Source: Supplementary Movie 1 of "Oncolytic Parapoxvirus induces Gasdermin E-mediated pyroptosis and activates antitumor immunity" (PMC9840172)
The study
The authors treat human and mouse tumour cell lines, mouse tumours and patient tumour samples with the oncolytic parapoxvirus ORFV (Parapoxvirus ovis), and ask whether and how the tumour cells die and what this does to antitumour immunity.

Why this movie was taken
It is part of the first description of how cultured tumour cells respond to the virus. NCI-H226 cells, a human epithelium-derived cancer line, were given ORFV (MOI = 1), with propidium iodide (PI) in the culture medium (2 µg/mL in the methods). It is a single view by time-lapse fluorescence microscopy: grey is the transmitted-light (bright-field type) image, red is PI. PI is normally kept out by an intact cell membrane and fluoresces strongly when bound to nucleic acids. The description gives 16 h of virus challenge; whether this is the start, end or length of filming is not stated. Frame interval and scale are not given, and no clock or scale bar is seen in the frames checked. No untreated control is shown.

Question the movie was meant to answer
What happens, over time, to the shape of virus-treated cells and to the state of their membranes, as judged by PI?

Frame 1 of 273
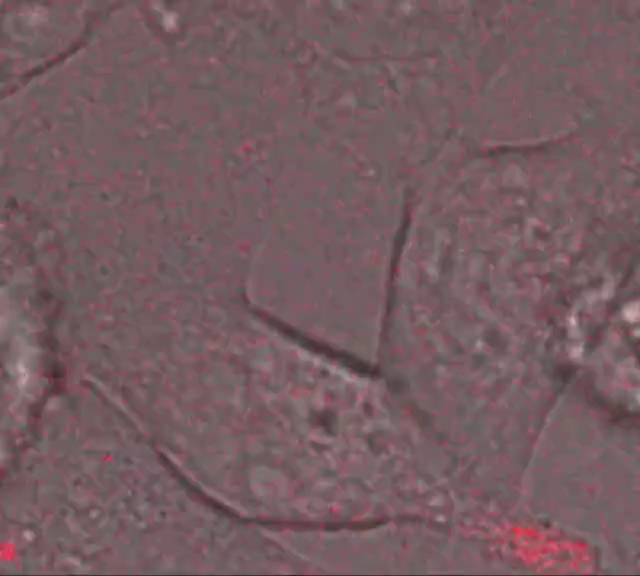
These are NCI-H226 tumour cells, epithelium-derived cells that normally grow attached and spread, with actin and adhesions holding the thin margins out. Their plasma membrane and ion pumps keep salt and water in balance and shut out propidium iodide (PI). ORFV is a poxvirus, and poxviruses are known to copy their DNA in the cytoplasm while interfering with host defences. The experiment asks whether infected cells keep this barrier, and what shape they take if it fails. A shrinking, fragmenting cell that excludes PI would suggest apoptosis, whereas swelling with PI entry would suggest lytic death, though late apoptotic cells also leak.

At this point most cells still look adherent and sealed. The central cells are broad and flat, with long smooth borders and granular, vesicle-rich interiors, and they hold no PI above the speckled background. Thicker, refractile cell bodies at either side are probably partly rounded, for reasons one frame cannot give. PI is concentrated in a patch beside the lower central cell and in a smaller spot further off, so some permeable cells or exposed nucleic acid are already present. Without an untreated control or known start time, neither can be pinned on the virus.

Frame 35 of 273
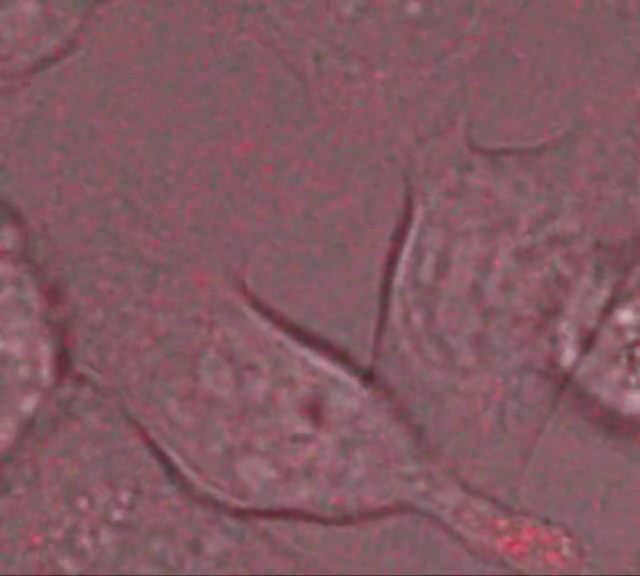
The cells still hold their barrier and are slowly remodelling their edges rather than dying. The lower central cell narrows toward one end, and its tail becomes more sharply outlined with inward-curving sides. A free edge that curves inward between fixed points is typical of actomyosin pulling against remaining adhesions, so modest contraction or ordinary motility is likely. Early viral effects on the cytoskeleton are possible but untested here. The thin margin at the cell's upper corner also becomes harder to trace, while its body stays broad and granular, with no blebbing or ballooning.

The PI-rich patch now appears to lie within or against the end of this tail, not simply beside the cell. PI does not spread from it to the cell body or nucleus, so it may be debris or a remnant of another cell. Both original PI spots weaken as the background rises over cells and bare areas alike; that general rise is therefore not evidence of PI entry.

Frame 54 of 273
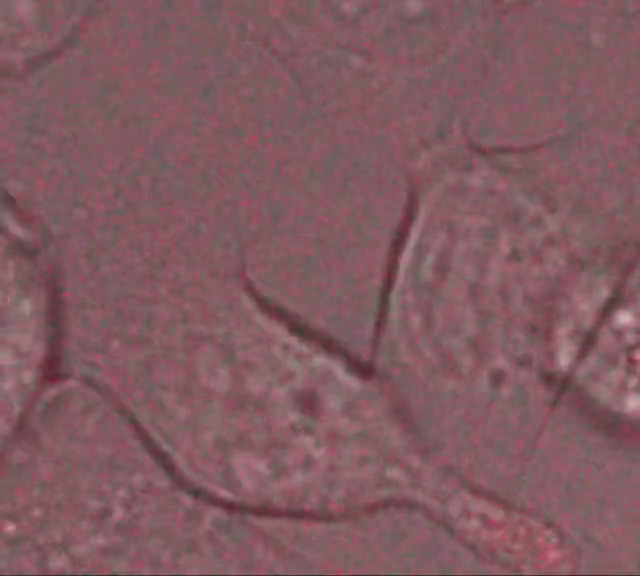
The tumour cells are still attached and sealed to PI, and what changes is the tension and thickness of their margins. Where the lower central cell meets the thick neighbour at its far end, its faint lower edge gradually sharpens into one continuous curve. The neighbour's own border straightens and forms a smooth arch at the same contact. This steady, local change fits actomyosin tension carried between cells that still hold each other and the substrate, although a thin margin slowly thickening or sliding would look similar. Neither central cell rounds up, swells or blebs. Dark granules come and go in the right-hand cell, probably moving vesicles.

PI in the tail fades progressively without spreading into the cell body. A freshly opened membrane should instead let PI reach the nucleus and brighten there, so this weakens the case for ongoing leakage. Bleaching, or breakdown of nucleic acid in old debris, is more likely. Any viral activity by this point has not visibly breached these cells.

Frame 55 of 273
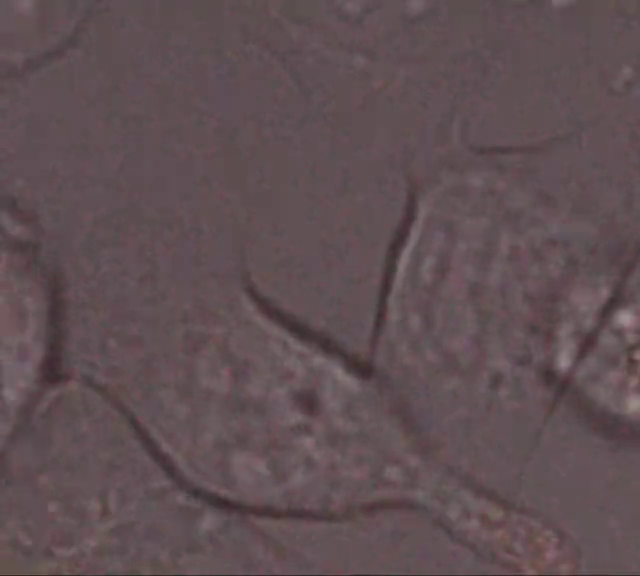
The tumour cells show no clear change of state in this single step: both central cells keep their spread shape, taut borders and shared contact, with no swelling, blebbing or detachment. The left-hand neighbour's upper edge looks slightly altered, which could be ordinary membrane movement and does not amount to collapse.

The PI-channel haze drops at once over cells and bare areas alike, so it reflects imaging or display scaling rather than dye leaving cells or membranes resealing. With that haze gone, the central cell bodies show no nuclear PI, which supports the view that they are still sealed. The tail keeps a weak, confined PI signal, as expected if nucleic acid is trapped in old debris or a dead remnant. Because scaling can shift like this, the tail's earlier fading is weaker evidence for bleaching or nucleic acid breakdown than I suggested.

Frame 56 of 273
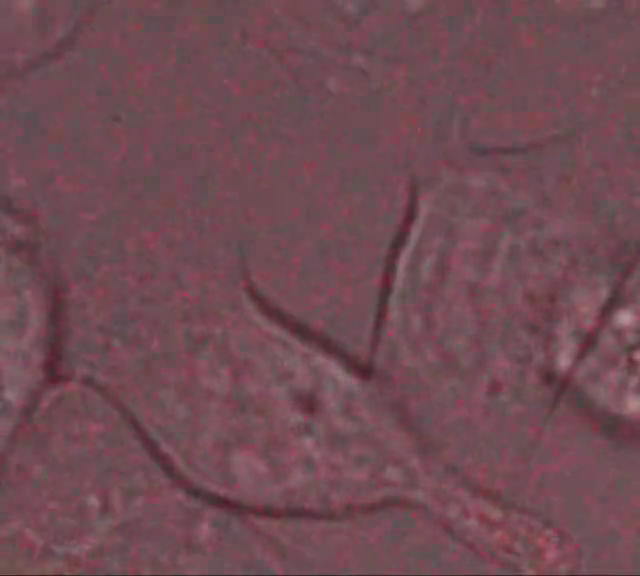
The tumour cells did not visibly change over this step. Both central cells stay spread, with the same taut edges, the same notch where they meet and the same granular interiors, so their adhesions and cortical tension are holding. A fine line that crosses in front of the refractile right-hand cell toward the tail continues the far margin of the right-hand central cell, so it is probably that cell's thin free edge, not a process of the refractile cell. It is harder to follow at its lower end, but the returning speckle could hide so thin a margin, so I would not call it retraction.

The PI-channel haze comes back as suddenly as it went, over cells and bare areas alike, which confirms it as an imaging or scaling effect. Dye crossing a failing membrane would instead collect on the nucleic acid of particular cells, and neither central cell shows a nucleus-shaped PI signal. The tail keeps its weak, confined PI, still best explained by old debris or a dead remnant. With this haze, however, only strong PI entry could be recognised; slight leakage cannot be excluded.

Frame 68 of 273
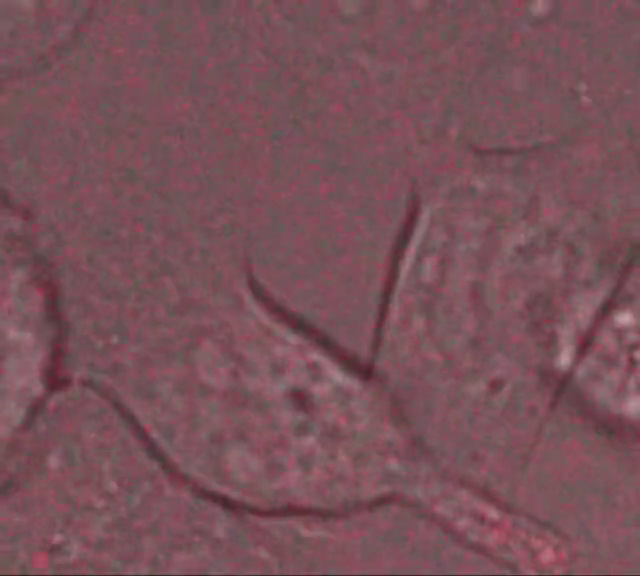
The tumour cells keep their adhesions and their barrier, with only small adjustments where they touch. At the contact between the left-hand cell and the lower central cell, a pale break becomes clearer between their two borders, and the left-hand cell's corner draws into a sharper foot. The left-hand cell's side also ends slightly more bulged and uneven. Such local shifts fit cortical tension and membrane movement at a junction that still holds; they are too small to call detachment or blebbing. Both central cells stay broad, and their granules and internal folds rearrange, as living cytoplasm would, though focus could contribute.

PI stays confined to the tail without reaching a nucleus, and it no longer fades clearly, so the earlier loss was not a steady decline. A small PI spot is visible at intervals among the granules of the cell at the lower left. It lies close to where the second PI spot was at the start and may be the same particle, carried about on or inside that cell, so it need not mark a new leak. The thin far margin of the right-hand central cell is visible again, so that edge had not retracted.

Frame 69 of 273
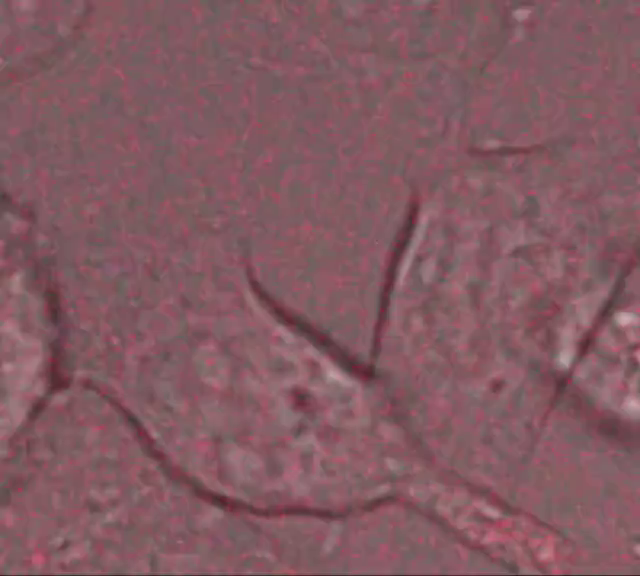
The tumour cells show no clear change of state over this single step. Both central cells remain spread, with the same notch and taut borders, so adhesion and cortical tension are still holding. The left-hand cell's side looks smoother and straighter than before, so the bulge I noted earlier was probably a brief membrane movement or image variation, not the start of a bleb. Its foot still meets the lower central cell across the same pale break, which argues against progressive detachment. Fine cytoplasmic texture differs throughout the field, including bare areas, so I would not read it as organelle movement. The dark bodies inside both central cells keep their places.

PI remains confined to the tail, with no nucleus-shaped signal in either cell body. The small PI spot near the lower left persists faintly, making a passing particle less likely, but it has no recognisable nuclear shape and does not establish a new cell death.

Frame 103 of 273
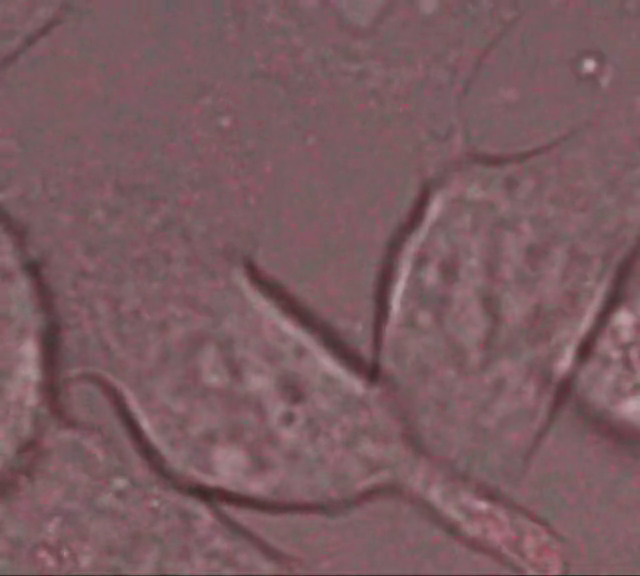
The tumour cells are pulling in and thickening their margins, and one contact has begun to give way, while their barrier to PI holds. The lower central cell's upper edge goes from curved to nearly straight and thicker. Its neighbour's side thickens and extends to the upper corner, where the faint rim becomes a clear arc. This gradual change across several cells fits rising cortical tension or thinning lamellae withdrawing toward thicker bodies. Early viral effects on actin or adhesion are possible, but ordinary contraction would look alike.

The left-hand cell's foot first weakens, then separates from the lower central cell and curls aside, so my earlier doubt about progressive detachment no longer holds. Below them, a granular cell's margin sharpens into a line. A small ring-edged body, probably a vacuole or vesicle, becomes distinct in the lower central cell.

PI stays in the tail, and the lower-left spot becomes a small cluster over the granular cell. Without a clear nuclear shape, it could be adhering debris or early leakage. Neither central nucleus stains, so shape change precedes any visible permeabilisation here.

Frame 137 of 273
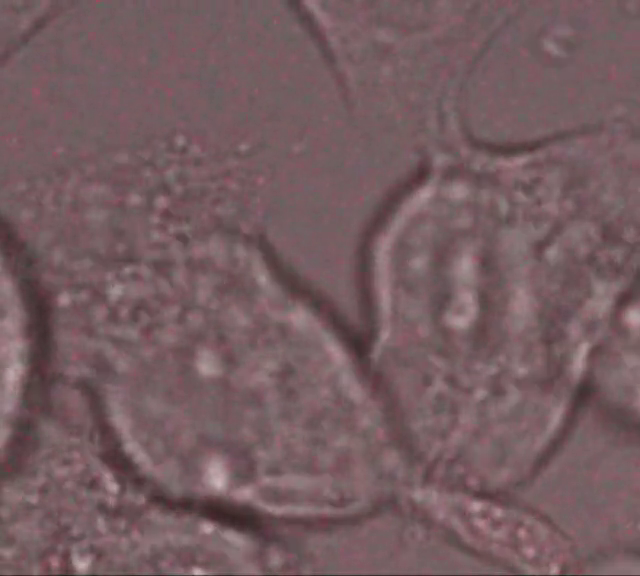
The cells move from slow tightening to losing their spread form, though neither central nucleus visibly takes up PI. The lower central cell's outer lamella breaks into coarse granules, first faintly and then across its whole upper-left region, while the main body becomes more sharply bounded. Its inward curve near the tail fills out, and in the last step its straight upper edge bows outward too. The right-hand central cell also bulges, its thin far margin becoming a thick convex edge, and the granular cell below loses its long straight margin.

Concave borders turning convex suggest that adhesion and edge tension no longer hold the cells flat, so contraction alone no longer explains the change. Early osmotic swelling is possible, but rounding without added volume could look alike. The granules may be small blebs, vesicles or membrane left by a withdrawing lamella. Pale bodies that the lower central cell has carried from the start roughly double in contrast and draw in, and a similar elongated body sharpens in the right-hand cell. Their place and form fit nucleoli condensing or becoming better exposed as the nucleus rounds, although vacuoles are not excluded.

The join to the tail narrows while PI stays inside the tail, favouring a separate dead remnant. Slight leakage elsewhere cannot be excluded, and a viral cause remains unproven without a control.

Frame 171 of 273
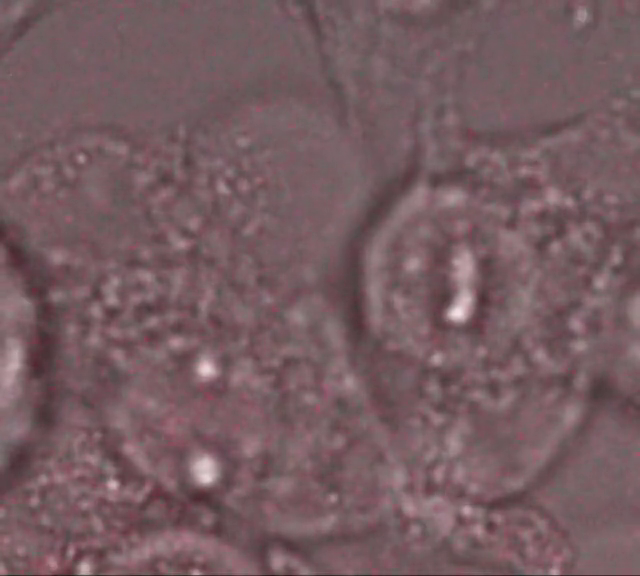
The lower central cell is now ballooning, which points to swelling, lytic injury more than to apoptotic shrinkage. Its straight edge bows out early and loses its sharp rim, and the granular upper-left area rounds into a dome. From about frame 155 a smooth, almost granule-free bubble emerges from the upper margin and keeps enlarging. Water probably follows ions into a cell whose volume control has failed, lifting membrane off the actin cortex; diluted cytoplasm would also explain the fading borders. Pyroptosis and other forms of necrosis can both look like this.

In the right-hand cell, coarse granules now surround a smooth, rounded compartment, probably the nucleus. The nucleolus-like bodies there and in the lower central cell reach their most compact, brightest form by about frame 160.

PI is also beginning to enter. It rises slowly over the lower central cell's probable nuclear region and over the granular cell below from about frame 156, then over the right-hand cell from about 165, while bare ground, the upper neighbour and the left-hand cell stay level. The signal is weak but keeps building, so it is not passing speckle. Rounding and nucleolar change therefore precede detectable PI entry, whereas the bubble and the leak begin almost together. In pyroptotic macrophages, permeabilisation and the start of swelling also coincide (PMC5682879), but that timing does not prove pyroptosis here.

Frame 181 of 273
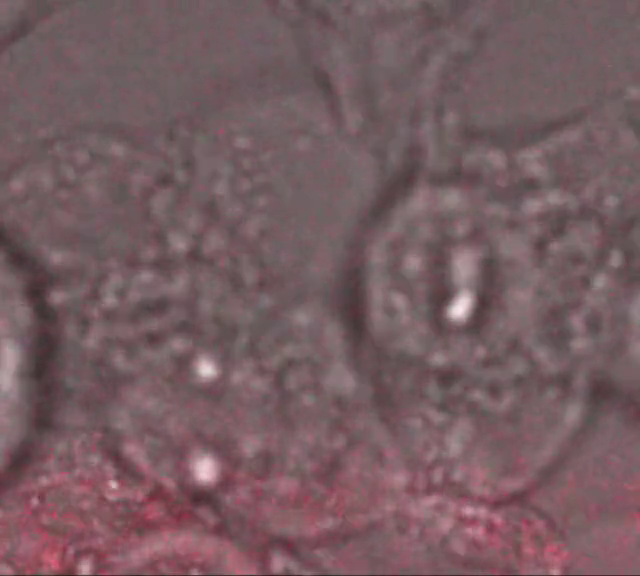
The lower central cell stays ballooned and keeps leaking slowly. Its clear bubble persists against the right-hand cell with little certain growth, so swelling has slowed or is too gradual to resolve here. Cytoplasmic granules still do not fill the bubble, which fits watery fluid beneath lifted membrane.

PI goes on building slightly over the lower central cell's probable nucleus, the granular cell and the right-hand nucleus until about frame 179, while bare ground and the upper neighbour stay level. The rise is small, but it continues the trend seen before and fits slow dye entry through a limited leak.

The last two frames say little more about the cells. The PI channel first dims over the whole field, then jumps across the lower part, bare ground included, above an abrupt level border that ignores cell outlines. A change in detection partway through the scan explains this far better than membrane rupture. The right-hand cell keeps its rounded nuclear compartment; its elongated nucleolus-like body looks partly dimmer only at the end, when fine detail softens generally.

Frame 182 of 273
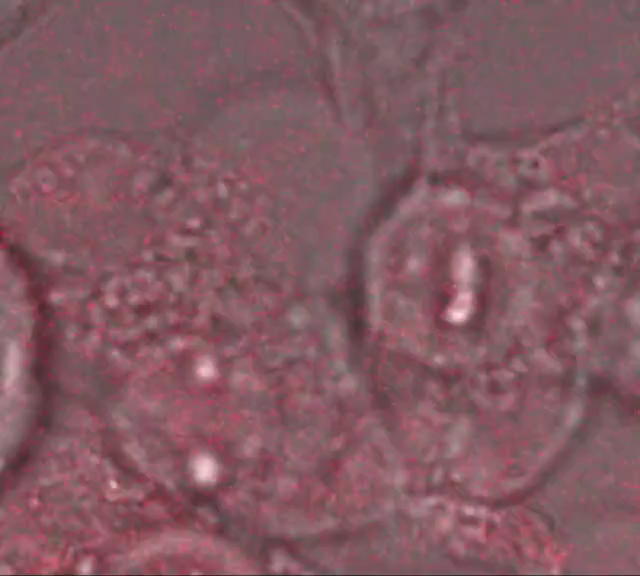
The ballooned cell and its right-hand neighbour keep their form over this single step, with no sign of collapse or bursting. The lower central cell still carries its clear, granule-free bubble, so the lifted membrane still encloses fluid. The right-hand cell's elongated nucleolus-like body is again bright and sharply outlined along its whole length, so its apparent dimming in my last note was loss of image detail, not a nuclear change.

The PI-channel signal over the granular cell and the old remnant stays as strong as it was, and the rest of the field now rises to join it, bare ground included. Detection is therefore more sensitive over the whole view, and the jump is not a wave of new leakage. What the higher sensitivity reveals is the pattern already present: PI is highest over the lower central cell's nucleus, lower over cytoplasm, weak in the bubble and lowest over bare ground. That order fits dye bound to DNA and RNA in cells already leaking, and the absolute rise cannot be read as faster entry.

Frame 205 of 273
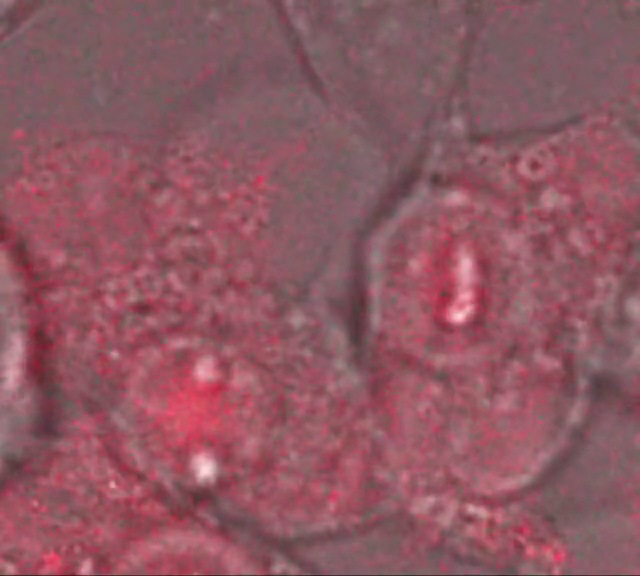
The lower central cell goes on accumulating PI through a barrier that was already leaking. PI now stands out in its nucleus between the two bright nucleolus-like bodies. Much of the abrupt brightening in the first few frames is the change in detection still settling, because the old remnant, the cytoplasm and even the bubble brighten with it. After that the nucleus gains about a third more, against a sixth in the cytoplasm and a tenth in the remnant, so a real, selective gain remains. PI over the granular cytoplasm probably reports binding to RNA.

The clear bubble stays weak in PI, as expected of fluid poor in nucleic acid, and it does not collapse. Slow staining of a still-ballooned cell fits limited leakage better than wholesale bursting. In pyroptosis, gasdermin pores admit PI in this way, but other membrane lesions could too.

The right-hand cell follows at a lower level but in similar proportion: PI gathers around its elongated nucleolus-like body, while the granular cytoplasm below its nucleus smooths out, perhaps through dilution. The granular cell below also shows somewhat more PI over its rounded, nucleus-like compartment than over its cytoplasm. With rounding before detectable PI entry and no prior fragmentation, lytic death is favoured over late apoptosis.

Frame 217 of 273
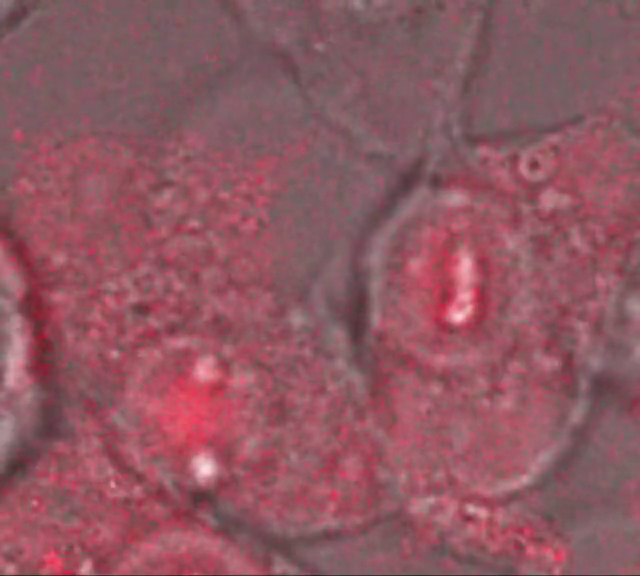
The two central cells remain permeable but intact in outline. PI in the lower central cell's nucleus rises by only about a tenth, no more than the old remnant drifts, while the right-hand nucleus gains about a quarter around its elongated nucleolus-like body. Nuclear signal that persists without spreading fits dye bound to retained DNA. The right-hand cell began to stain later and is still loading; the slow change in the lower one suggests limited entry or staining near its limit, and one PI channel cannot tell these apart. The clear bubble remains poor in PI and does not collapse, and neither nucleus fragments, so swollen, lytic injury still fits better than apoptotic breakup.

The clearest movement is in the cell above them. Its two sides draw apart, and its narrow lower end fills into a rounded front against the bubble, while its interior stays pale in PI. This neighbour may be starting to swell as the central cells did before they stained, but a living cell spreading or sliding over the ballooned one would look similar. Its granules do not visibly disperse, so I would not call it dying.

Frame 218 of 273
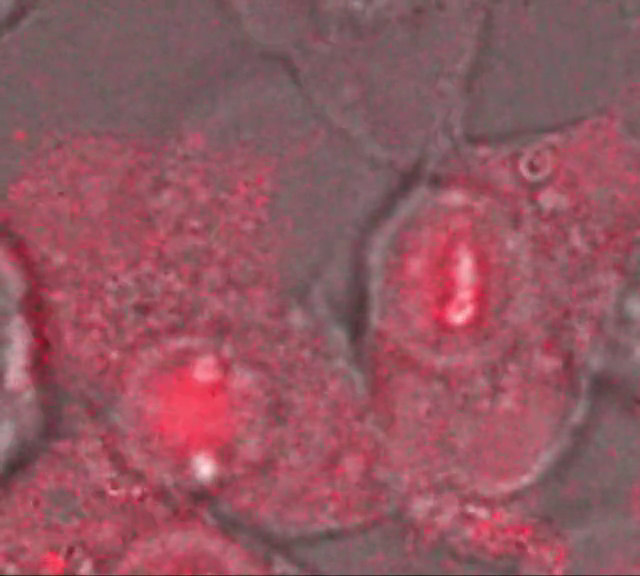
The two permeable central cells show no reliable change of state over this step, although PI looks suddenly stronger. In the lower cell it appears to fill more of the space between the two nucleolus-like bodies, and the right-hand nucleus brightens around its elongated body. But the old remnant and the cytoplasm of the leaky cells brighten in the same step while bare ground darkens, as a steeper display contrast would do. A membrane opening further in one cell would not act on a dead remnant and bare ground at once, so I would not read this as a new rupture or as faster dye entry.

About half of the lower central nucleus now lies at the top of the display range. Its brightness and apparent size can therefore no longer measure further loading, while the less intense right-hand nucleus can still be followed. The clear bubble and the cell above stay pale. Neither central cell collapses or fragments, and the upper neighbour shows no clear further swelling or PI entry.

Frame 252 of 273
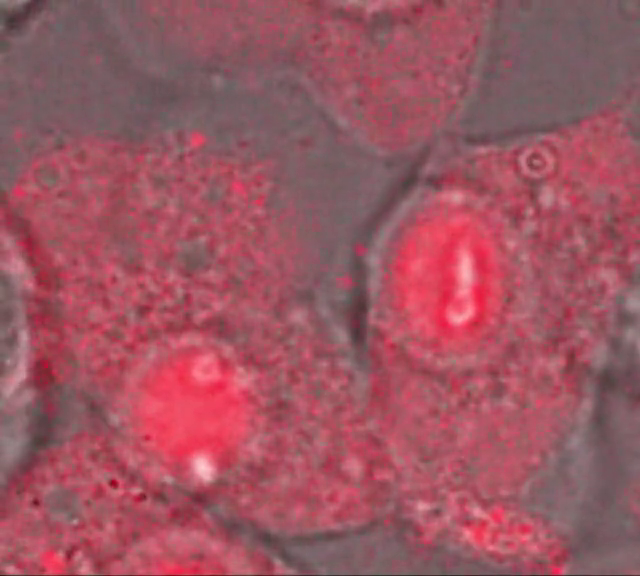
The loss of barrier now spreads to the upper neighbour, joining the two central cells and the granular cell below. PI climbs steadily across its cytoplasm from about frame 220, roughly threefold over the rest of the interval, probably on RNA. Its lower end fills into a smooth convex front, and a pale, granule-poor swelling bulges from its left flank. Bare ground and the lower cell's clear bubble stay level meanwhile, so this is not haze. Widening before PI entry repeats the central cells' order, so the sliding or spreading I allowed for is now less likely.

The right-hand nucleus is still loading: PI spreads from its nucleolus-like body across a smooth oval, gaining at least a fifth while PI in the remnant stays level. The oval neither shrinks nor fragments. The lower central nucleus looks full and steady, but it lies almost wholly at the display limit, so it may still be gaining and its filled outline is partly a display effect.

The right-hand cell's lower bulge loses its bright rim, as expected if leakage dilutes the cytoplasm toward the medium's refractive index, though flattening could contribute. Lytic death is strengthened; gasdermin pores remain a guess.

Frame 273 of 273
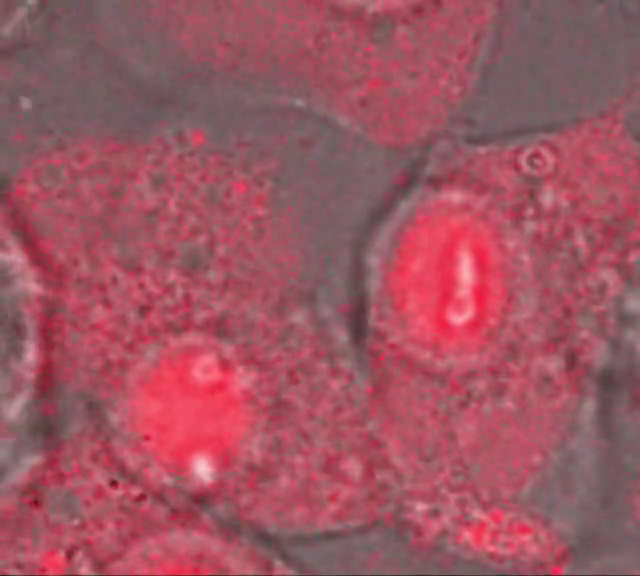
The two central cells have reached a late, slowly changing stage of lytic injury, while the upper neighbour is still being reshaped. PI stays high in both central nuclei with no clear further rise. The lower nucleus has been at the display limit throughout and about half of the right-hand one now reaches it, so this plateau cannot show that accessible DNA is saturated. Neither nucleus shrinks or fragments, and the clear bubble stays inflated and poor in PI, so these dead or dying cells leave swollen, leaky bodies rather than apoptotic fragments.

The upper neighbour's concave flank gradually fills while its tip pulls back slightly. PI spreads into the swelling on that flank and rises more slowly in the rest of its cytoplasm. Continued swelling with leakage fits best, though loss of adhesion could also round its border. No stained nucleus is seen, but much of this cell lies outside the view.

The left-hand cell, although cut by the edge of the view, still excludes PI, so death is not synchronous. Swelling with PI entry supports lytic death, but cannot prove pyroptosis or, without a control, a viral cause.

